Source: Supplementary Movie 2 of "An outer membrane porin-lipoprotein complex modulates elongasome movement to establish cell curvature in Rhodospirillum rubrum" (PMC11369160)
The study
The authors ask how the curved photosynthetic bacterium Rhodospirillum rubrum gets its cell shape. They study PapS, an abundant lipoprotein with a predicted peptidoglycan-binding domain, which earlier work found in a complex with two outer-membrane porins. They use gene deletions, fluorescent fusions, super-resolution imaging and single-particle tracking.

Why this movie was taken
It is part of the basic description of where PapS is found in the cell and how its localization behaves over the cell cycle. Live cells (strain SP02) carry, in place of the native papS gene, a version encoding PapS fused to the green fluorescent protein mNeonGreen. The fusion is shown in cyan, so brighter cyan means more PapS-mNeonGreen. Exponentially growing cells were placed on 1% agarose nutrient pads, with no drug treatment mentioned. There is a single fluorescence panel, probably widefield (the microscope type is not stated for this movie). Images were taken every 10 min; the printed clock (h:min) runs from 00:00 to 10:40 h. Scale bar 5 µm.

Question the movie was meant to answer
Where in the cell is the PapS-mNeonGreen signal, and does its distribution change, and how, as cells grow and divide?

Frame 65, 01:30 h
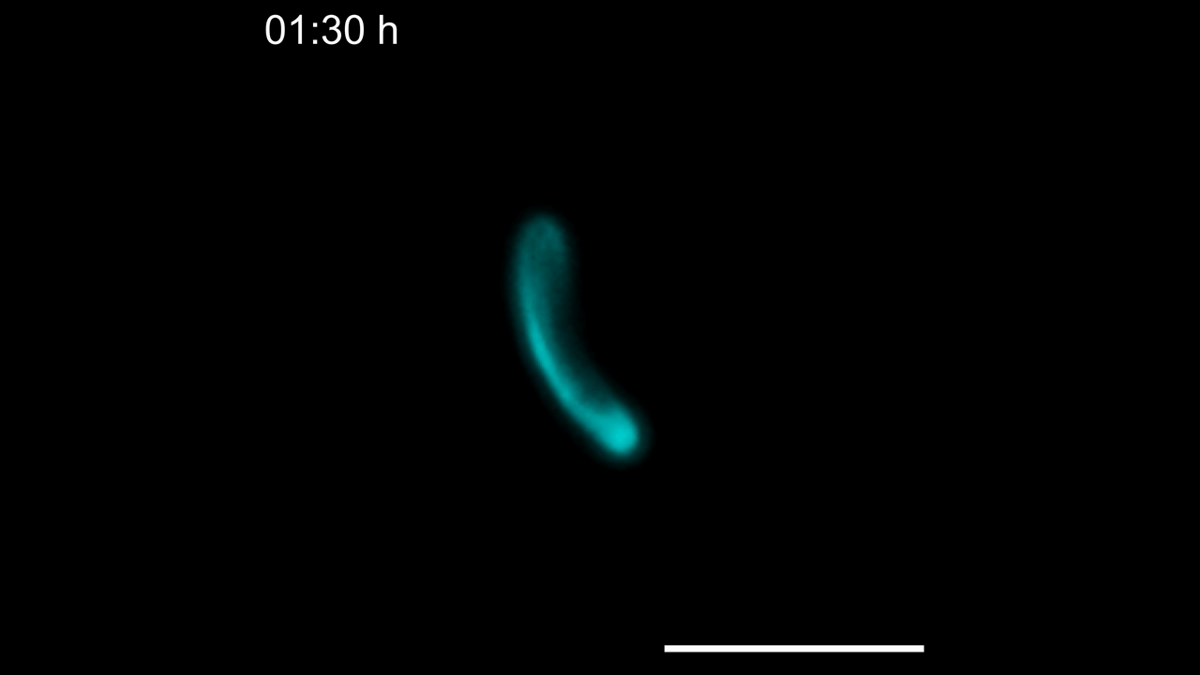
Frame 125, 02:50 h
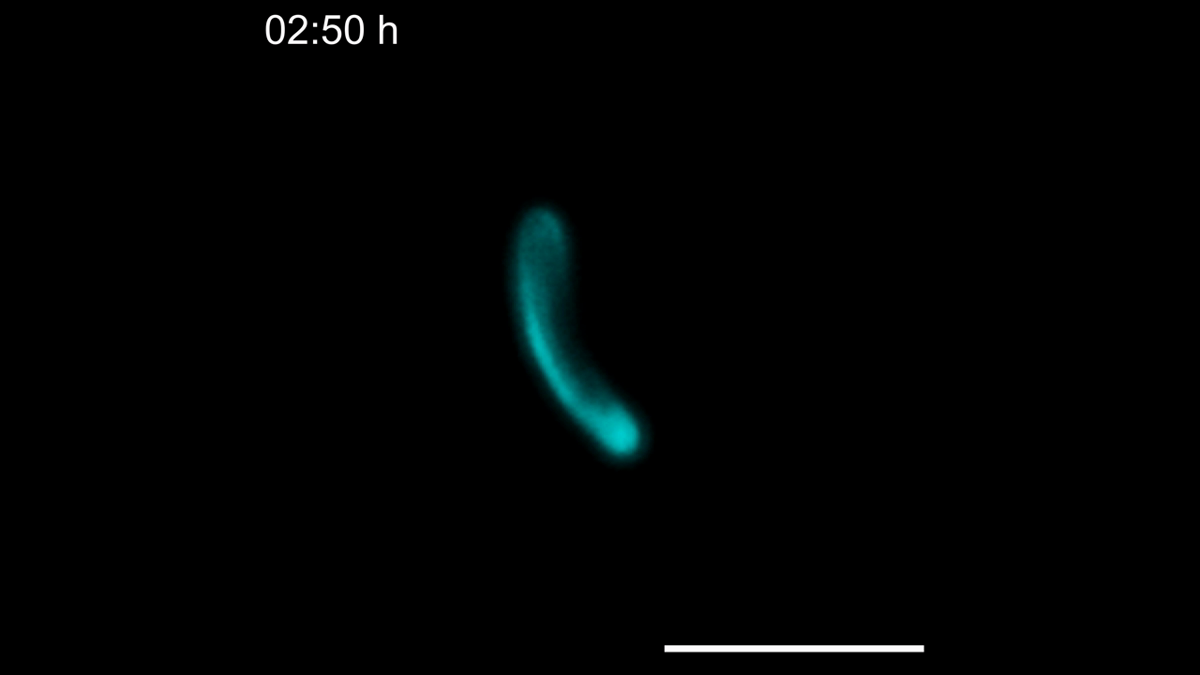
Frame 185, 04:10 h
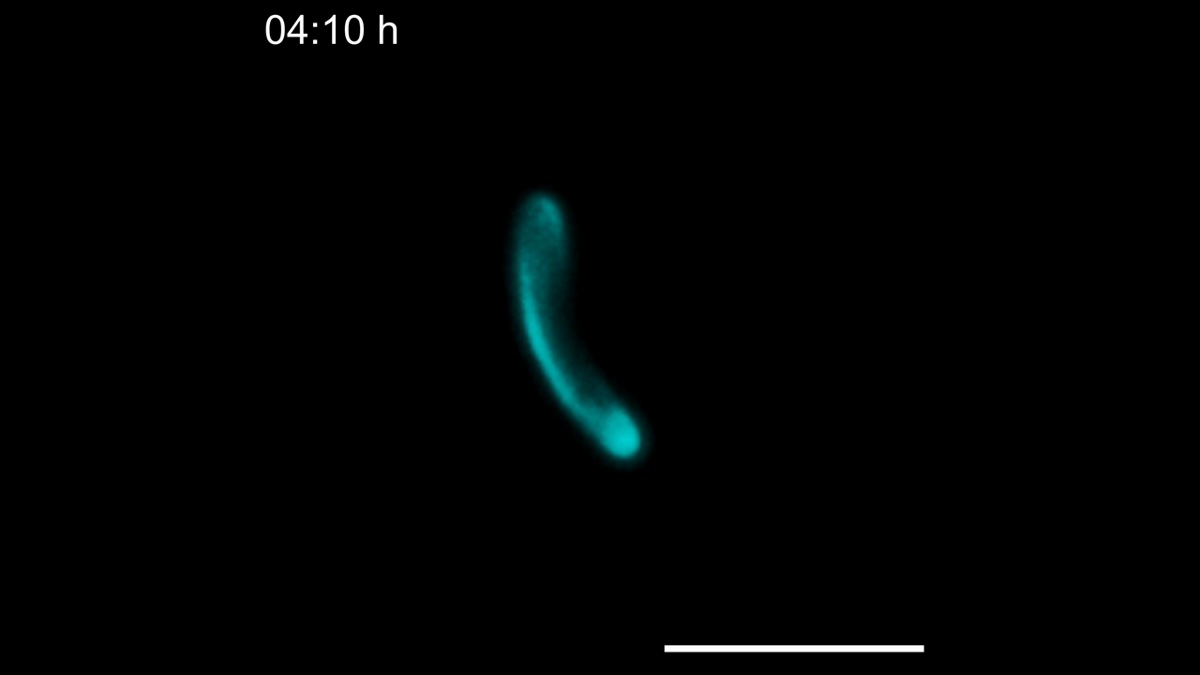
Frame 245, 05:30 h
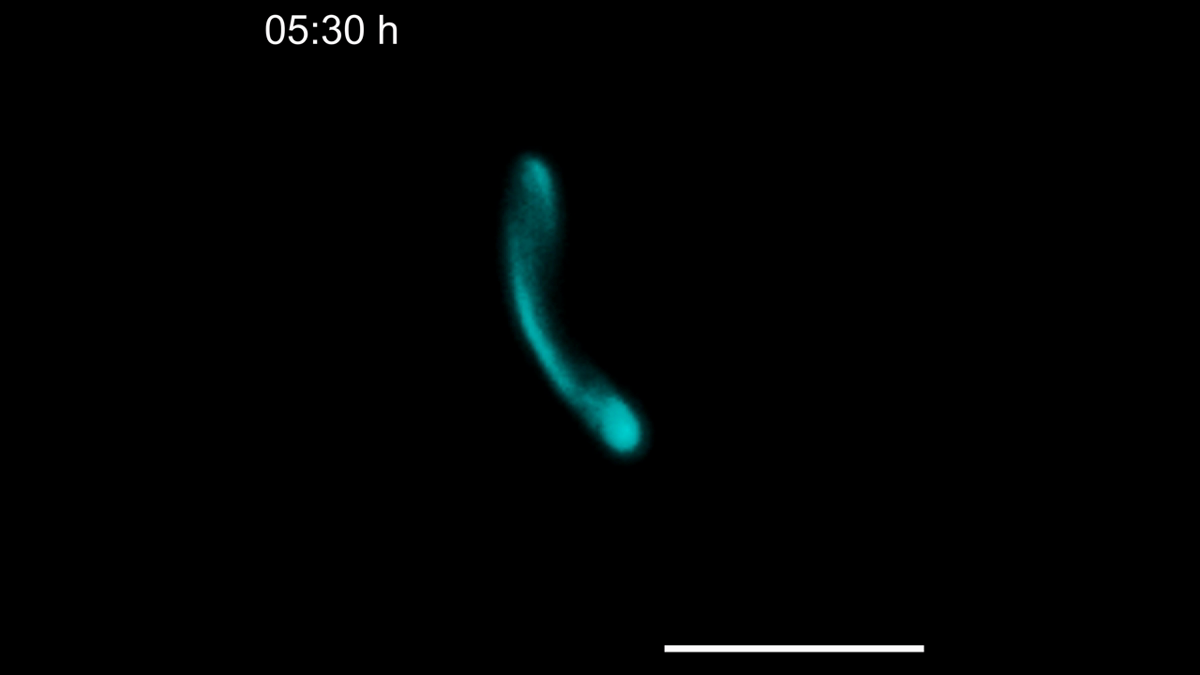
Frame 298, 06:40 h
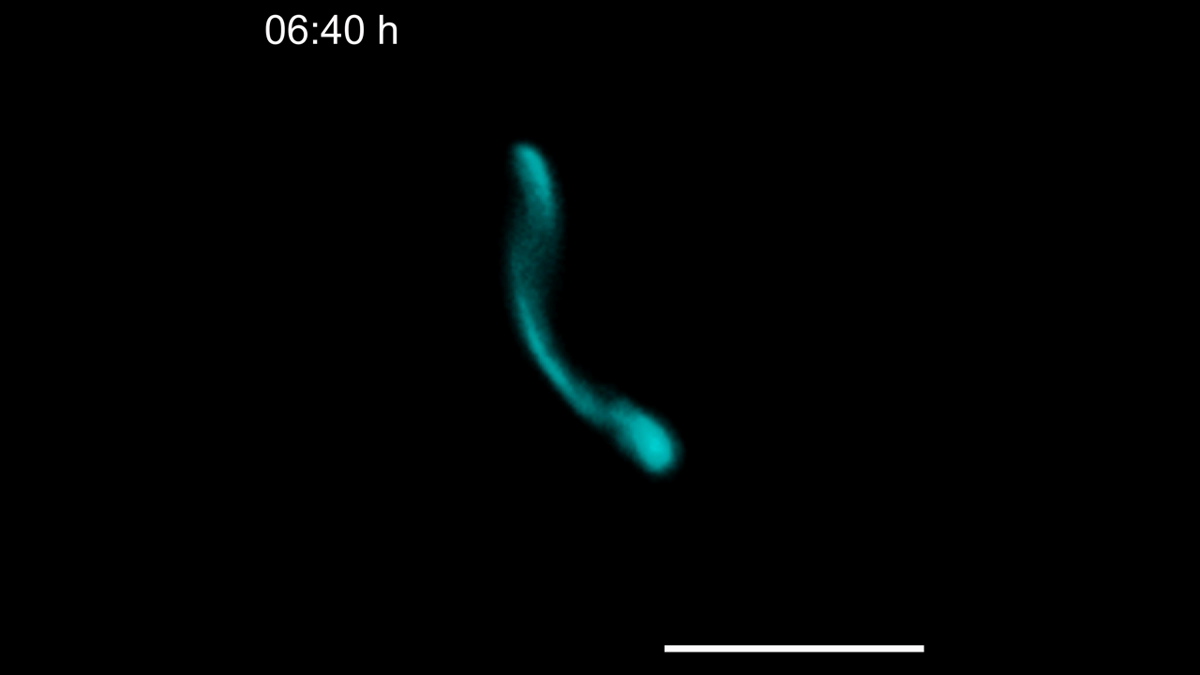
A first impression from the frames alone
PapS appears on the future convex flank before the tip visibly bends that way. Frames: a faint PapS patch forms at the dim pole across the cell from the main band by about 02:50. It is a clear streak by 04:10, when this end looks straight or still follows the original curve. The opposite lean is faint at 05:30 and clear by 06:40, with the streak on its convex side. In projection PapS enrichment therefore leads the local reversal of curvature by an hour or more. Inference: this order fits PapS marking or helping to make the convex flank better than PapS simply following visible bending. Caveat: the helix may already have curved out of the image plane and been revealed by growth or rolling.

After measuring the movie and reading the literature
Curvature protein seems to precede bending at pole
In one filmed cell of a spiral bacterium, the curve-marking protein PapS shows up on one side of a cell tip about 90 to 170 minutes before the tip is seen to bend that way, but flat images can create such a delay by themselves, so the movie cannot say whether PapS comes before the bend.

What could not be tested comes first. The question is whether PapS reaches a flank of the cell tip before that flank becomes convex in 3D. The movie is one fluorescence plane of one cell, so this cannot be answered here. Other poles were not measured and no tool calls remain.

What is seen, in 1 of 1 cell: signal at the dim pole moves to the right flank. Asymmetry is slightly negative at the start, 0.05 at 200 min and 0.15 at 280 min. The midline bends the new way from 310-330 min and the left edge reverses at 320-350 min. At matched thresholds the lead is 90-170 min. It is not a brightness-scaling effect, which cannot swap sides. A faint off-centre spot is present in the first 90 min, so the start is earlier than reported.

What it means is open. A ribbon that changes flank crosses a whole cell width; a short arc hardly departs from straight. In a blurred helix model, 2 of 2 runs with PapS and shape exactly in step showed an apparent lead, as did 3 of 4 with shape ahead of PapS. Visible order is therefore weak evidence for true order. PapS-ahead models fitted midline curvature worse.

Several results go against the in-step reading. It was not the best fit: shape slightly ahead did better, and in-step runs bent 60-90 min too late. In the earlier model, in-step never reversed the left edge and overshot late asymmetry, and a PapS-ahead run did better on both, though without aligning the tip. Ribbon positions were taken from the same images. In Movie 4, with phase outlines, ribbon and outline inflection coincide in 1 of 3 cells; in cell III the ribbon changes flank without outline reversal, which suits either projection or PapS-first. Registration was imperfect. The crossing point stays about 4.9 µm from the old pole for four hours while the new-pole side lengthens, which also suits twist or roll.

The source plots this cell in Fig. 2d and notes the brightening new pole, without stating an order in the parts read. It argues PapS establishes curvature; a reviewer said establishment was not shown. Nearest other papers opened, on H. pylori CcmA and R. rubrum BacA/LmdC, gave no lead-lag test in the passages read. What remains new is one measured delay in one cell.

Verdict: observation confirmed in projection; causal order cannot be told. A projection effect is the most likely single account (about 55%); PapS-first about 15%.

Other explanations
1) PapS truly reaches the flank first and helps bend it (about 15%). For: projected lead of 90-170 min in 1 of 1 cell; better late left-edge and asymmetry fit of a PapS-ahead model; Movie 4 cell III, where the ribbon is on a new flank with no reversed outline, fits this as well as projection; the paper's genetics show curvature needs PapS. Against: worse midline curvature fit.
2) Twist or roll brings an already curved tip into the image plane (about 20% as main cause; overlaps with projection). For: the crossing stays 4.84-5.04 µm from the old pole to 270 min while the new-pole side grows 0.35 to 1.00 µm, unlike uniform stretching. Against: early old-pole crossings are intermittent, so no coherent rigid roll was shown. Not separable without z.
3) Bending first, PapS follows (about 7%). For: best curvature fits had shape ahead. Against: visible order is the reverse; the model is crude.
4) Noise, display scaling or focus (about 3%). Against: same trend at three thresholds; scaling cannot reverse sides. A slow focus change was not excluded.

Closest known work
Nearest: PMC11369160 (source, opened in sections): same cell, ribbon and new-pole brightening, and PapS needed for curvature. Left as new: only the measured delay between PapS shift and visible bend in 1 cell, whose meaning is open.
PMC7012605 (opened, passages): H. pylori CcmA most abundant at positive Gaussian curvature and proposed to promote wall synthesis there; different protein, no lead-lag test in the passages read.
PMC10945521 (opened, passages): R. rubrum BacA and LmdC at the inner curve, loss increases curvature; opposite side, no lead-lag test in the passages read.
PMC9507126 and PMC10151779: search results only, not opened. Six searches returned no opening describing PapS preceding bending; the search covers titles and abstracts only.

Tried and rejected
Gradient edges gave unusable widths and a normal-refined quartic midline was unstable, with nan rows; replaced by row edges at three thresholds. Kymograph script crashed after 360 min; only printed values used. First Movie 4 registration hit its shift limit; repeated with a wider range, overlap still only 0.57-0.63. Crossing positions moved between registrations: cell I 0.36 and 1.41 became 1.74; cell II 1.29 became 1.32 (inflection 1.35) plus a new one at 2.94; cell III 0.63 and 2.04 became 0.84 and 1.89 µm. First-registration correlation of ribbon side with outline curvature: 0.59, 0.99, 0.23 for cells I-III. First forward model too narrow and not orientation-aligned; second scanned five lags at two curvatures. One figure crop missed the cell.

